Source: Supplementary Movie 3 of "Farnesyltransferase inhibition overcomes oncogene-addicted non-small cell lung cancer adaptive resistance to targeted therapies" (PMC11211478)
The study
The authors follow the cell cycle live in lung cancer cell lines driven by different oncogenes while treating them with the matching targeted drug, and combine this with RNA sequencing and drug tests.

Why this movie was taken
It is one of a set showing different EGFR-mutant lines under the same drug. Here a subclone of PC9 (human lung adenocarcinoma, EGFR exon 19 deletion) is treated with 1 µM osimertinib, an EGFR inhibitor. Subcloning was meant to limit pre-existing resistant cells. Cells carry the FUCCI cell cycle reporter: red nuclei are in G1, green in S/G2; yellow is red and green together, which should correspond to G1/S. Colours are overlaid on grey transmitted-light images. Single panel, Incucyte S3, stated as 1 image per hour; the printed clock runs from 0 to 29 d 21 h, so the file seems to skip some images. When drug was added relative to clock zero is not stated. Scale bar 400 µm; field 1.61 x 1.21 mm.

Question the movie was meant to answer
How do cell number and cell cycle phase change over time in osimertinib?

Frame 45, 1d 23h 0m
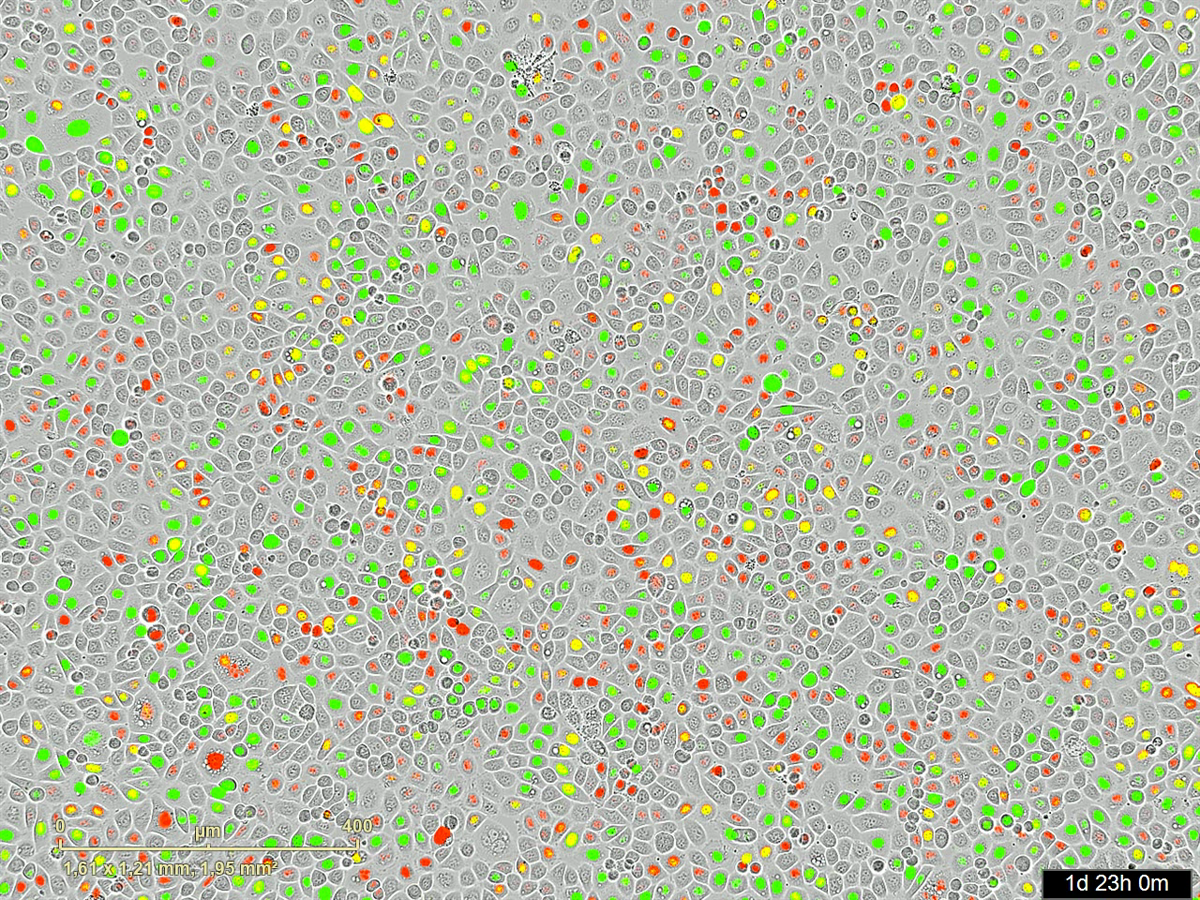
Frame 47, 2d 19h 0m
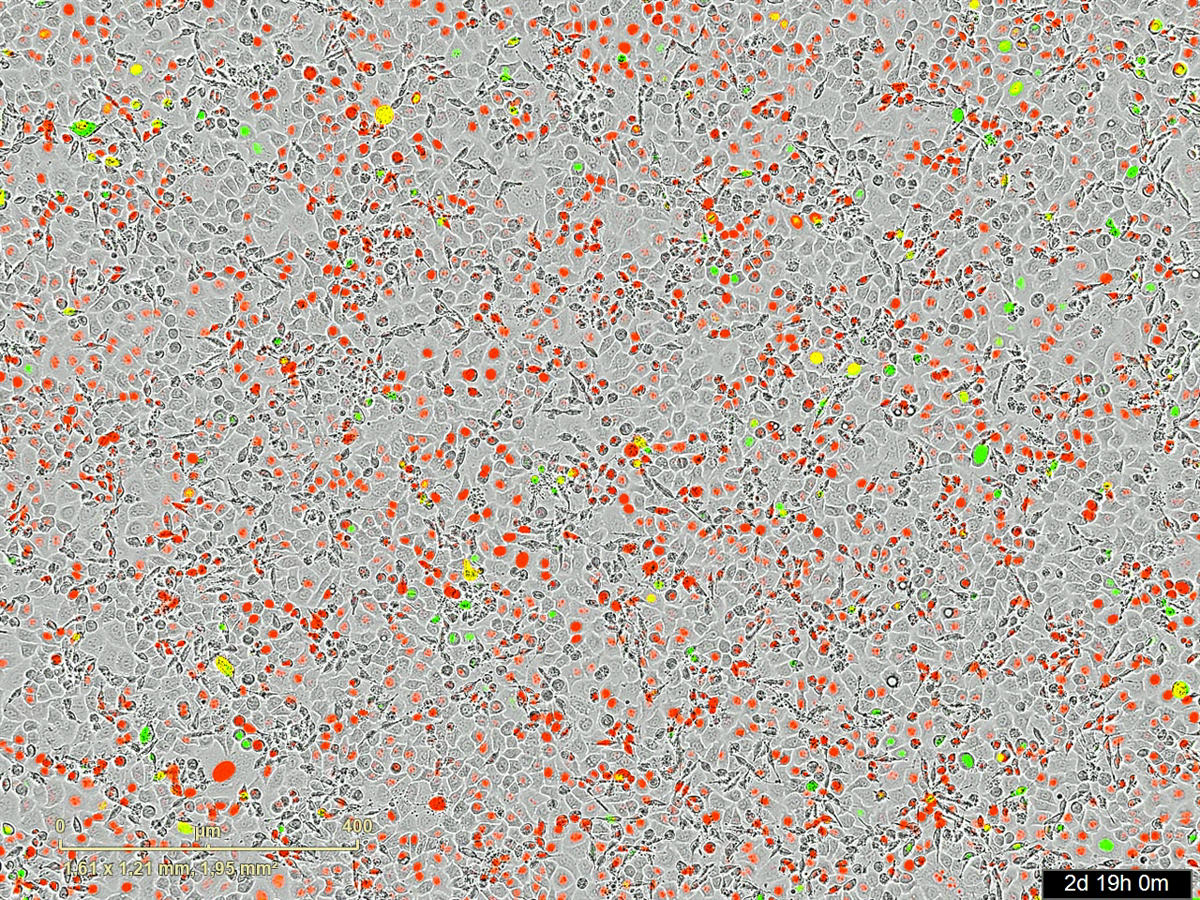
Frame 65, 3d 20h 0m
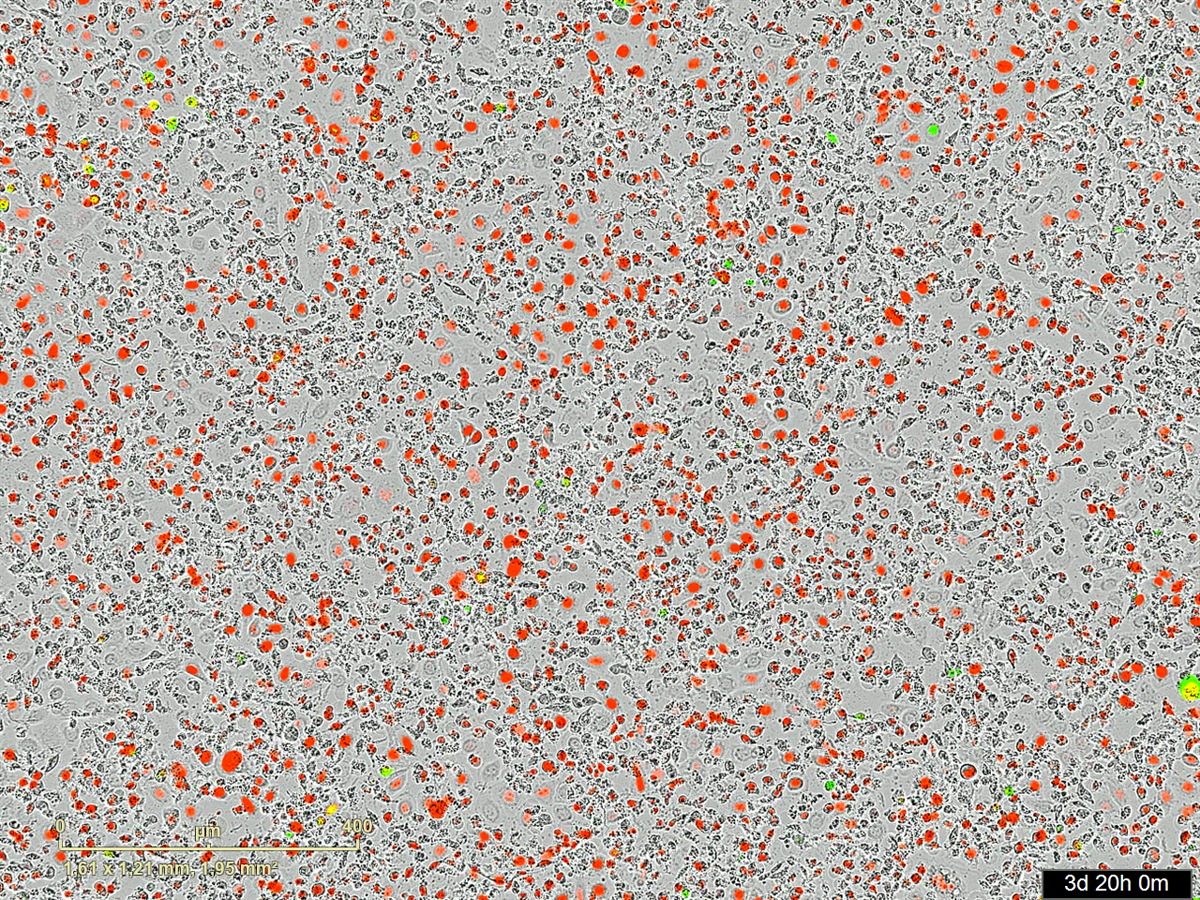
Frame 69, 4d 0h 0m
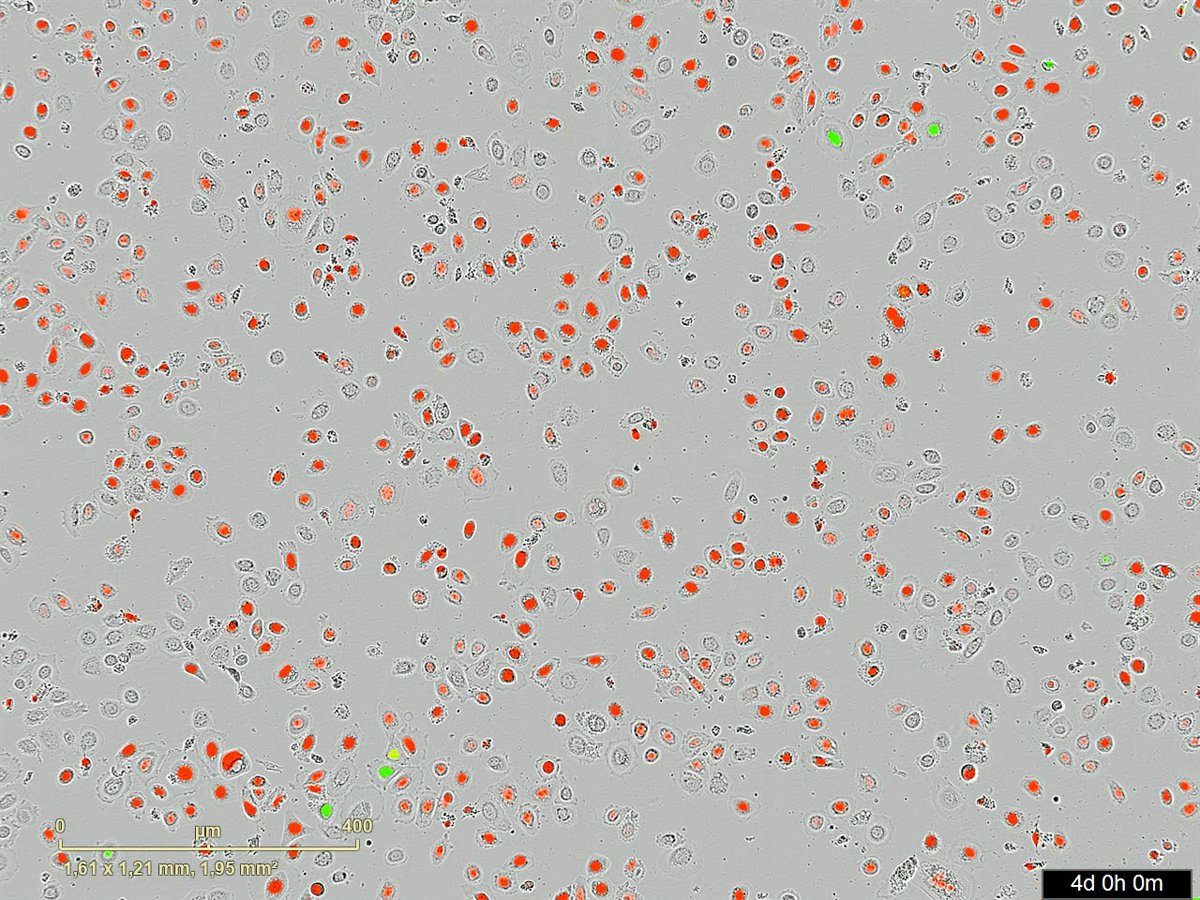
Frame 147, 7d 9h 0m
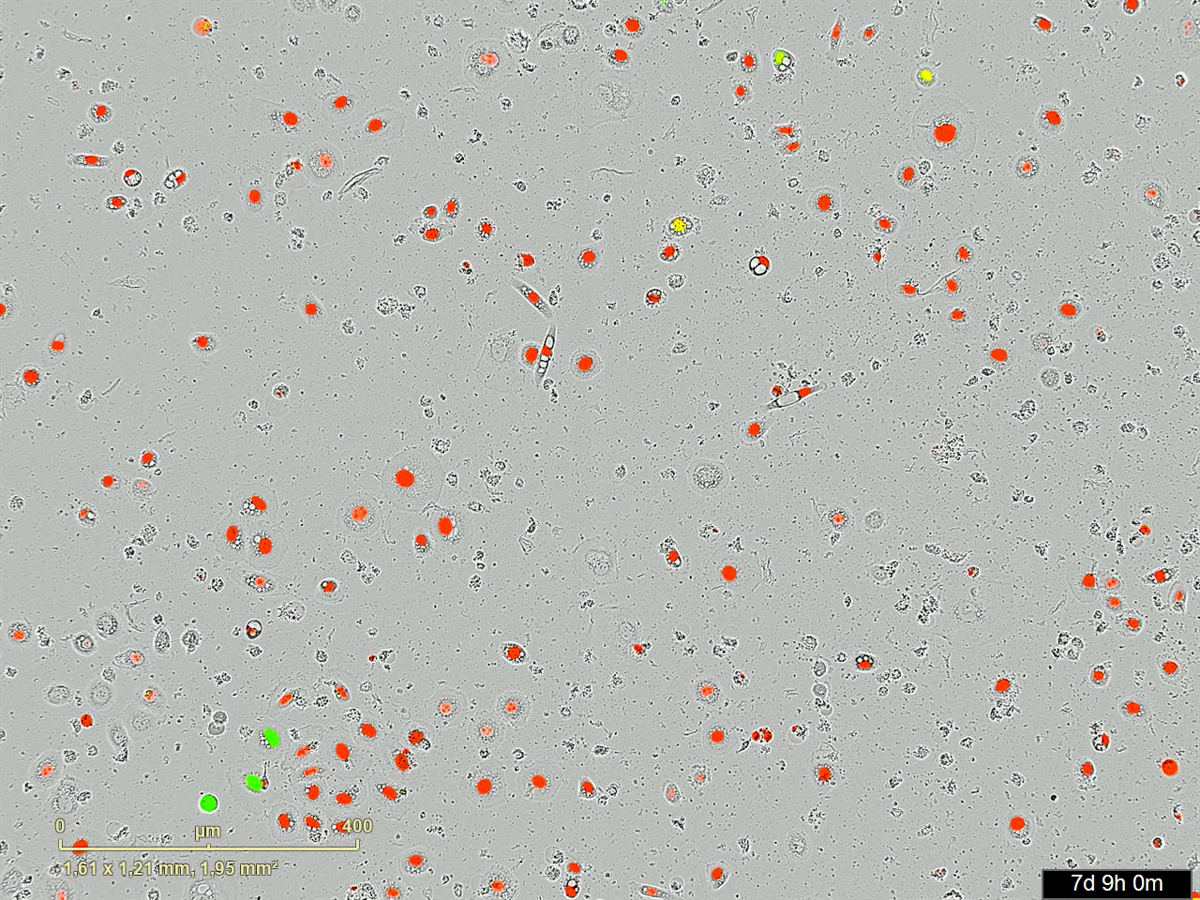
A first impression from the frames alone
The colony's probable founders were entering S phase while most cells were still dying, with no evident long dormancy. Seen: a neighbouring pair at this site is double-positive or S/G2 at 4d 0h, about two days after presumed drug addition. S/G2 nuclei recur there at 4d 21h, 5d 14h, 6d 6h and 7d 3h, and the colony then grows from this site. A quiescent tolerant state followed by late awakening would predict prolonged G1 first. Inference: either a rare cell was already less dependent on EGFR, despite subcloning, or bypass signalling was engaged within two days. Continuity from this pair to the colony is likely but not traced cell by cell.

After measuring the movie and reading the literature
Regrowing colony traced to early-dividing neighbouring cells
In one field of drug-treated lung cancer cells, 18 of the 21 labelled cells in the young regrowing patch were traced to five neighbouring cells that began copying DNA about two to three days after the presumed time of drug addition, mostly to three of them, while another one's daughters paused for about five more days.

Limits first. Ancestry is traced to 7d9h in one field; the later colony spreads from the same patch but was not traced. Kinship before drug cannot be tested because 20 h are missing and cells were confluent. No signalling was measured, so cause is untested.

Within those limits the observation holds. At 4d0h two neighbouring living cells at the lower left are in S or entering it. The lower one (A) was red, so in G1, from at least 3d2h, turned orange at 3d16h, divided about 4d18h and had six descendants by 7d5h. The stated refutation is excluded for the early patch.

The pair is not the whole founder set. Of six early S-entering cells followed there, three expanded: A, D and F. B left two daughters, G one survivor, E none. At 7d9h, 18 of 21 labelled cells in the patch trace to these lineages (19 if a mitotic cell counts as two); three red neighbours showed no division.

The interpretation needs correcting. All six were in G1 first; with drug near clock 2d0h (inferred from Supplementary Fig. 2A), the pause was about 1.7-3 days. B's daughters then stayed red for about five days; one is securely followed to re-entry at 10d11h, the other passes through contact with a neighbour. So long G1 also occurs within the colony. Elsewhere early S cells died, endoreplicated or stalled, so early S entry alone does not predict success.

The 4d0h wash cannot have started A, B or D. Clustering is strong at 4d9h-4d17h (5/10 versus 3/296 at 4d11h; scan p<=0.001) but not significant at 4d2h-4d7h, and the test was post hoc. It hints at, and does not show, inherited readiness. Random division and death, which explains colony variation in most PC9 sublines, could also give three successes in six.

The central idea is the paper's own: 'dynamic rather than a dormant state', 'early escapers' in these movies, and immediate regrowth of S/G2 cells sorted at day 5. Supplementary Fig. 16 shows endoreplication in this line. Melanoma cells escape within three days and cycle with long pauses. What remains new is detail: the traced founders, their clustering and the paused daughters. Movie 4 shows no regrowth; Movies 1 and 2 were unavailable. A decisive test is uninterrupted imaging through drug addition with lineage barcodes in several wells.

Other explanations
1. The pair died or left no descendants and long-arrested cells founded the colony: rejected for the patch at 7d9h (A left 6 cells). B's late re-entry shows such cells can add later. 0.03.
2. The 4d0h wash triggered S entry: excluded for A, B and D (3 of 6); possible for F, E (4d9h) and G. 0.1 as main cause.
3. Pre-drug, heritable readiness in a sibling patch. For: clustering in 5 of 10 frames at p<=0.001. Against: not significant at 4d2h-4d7h; only 3 of 6 expand; B's daughters stall; subcloning; isolated S entries elsewhere. Decisive test (kinship before drug) cannot be run. About 0.3.
4. Escape acquired under drug, with or without a local niche. For: G1 arrest first; paper reports AXL/EMT/Rho signatures in HCC4006 escapers. Against: does not itself predict a patch. No signalling readout here. About 0.5.
5. Artefact or dead-cell fluorescence: rejected for these cells, which round up, divide and give dim then red daughters; it does explain many speckled yellow bodies in debris. 0.02.

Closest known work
Nearest: PMC11211478 (source, opened): same line, drug and early escapers; no founder tracing in the parts read.
PMC7979728 (opened by keyword): single-cell tracking of BRAF-mutant melanoma in dabrafenib. After quiescence a subset re-enters the cycle within 3 d, cycles with long pauses and outgrows the rest; reversible, not pre-existing. Same behaviour including the pauses; different cancer and drug.
PMC8195356 (opened by keyword): PC9 sublines vary in EGFR-inhibitor response; colony variation in most sublines fits random division and death, which could also explain 3 of 6 here. No founder tracing in the passages read.
Oren 2021 (Nature): not opened; known from the source paper's citation and search titles only.
PMC13379369: abstract only; cycling persisters in PC9 and HCC827.
Left as new: the traced founder set in PC9 with osimertinib, its clustering, and one founder's paused daughters. One field.

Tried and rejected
Tracing before drug: blocked by the 20 h gap and confluence. Median nearest-neighbour test: unstable (p 0.0005-0.12), replaced by a scan test that is itself not significant in the earliest frames. First report's 'at least four founders' narrowed: G kept one of two daughters, so only A, D and F are expanding by 7d9h. A-versus-B as sister divergence: kinship unknown. Yellow objects as G1/S throughout: many are debris. First backward crop was on the wrong cells; redone in a check.

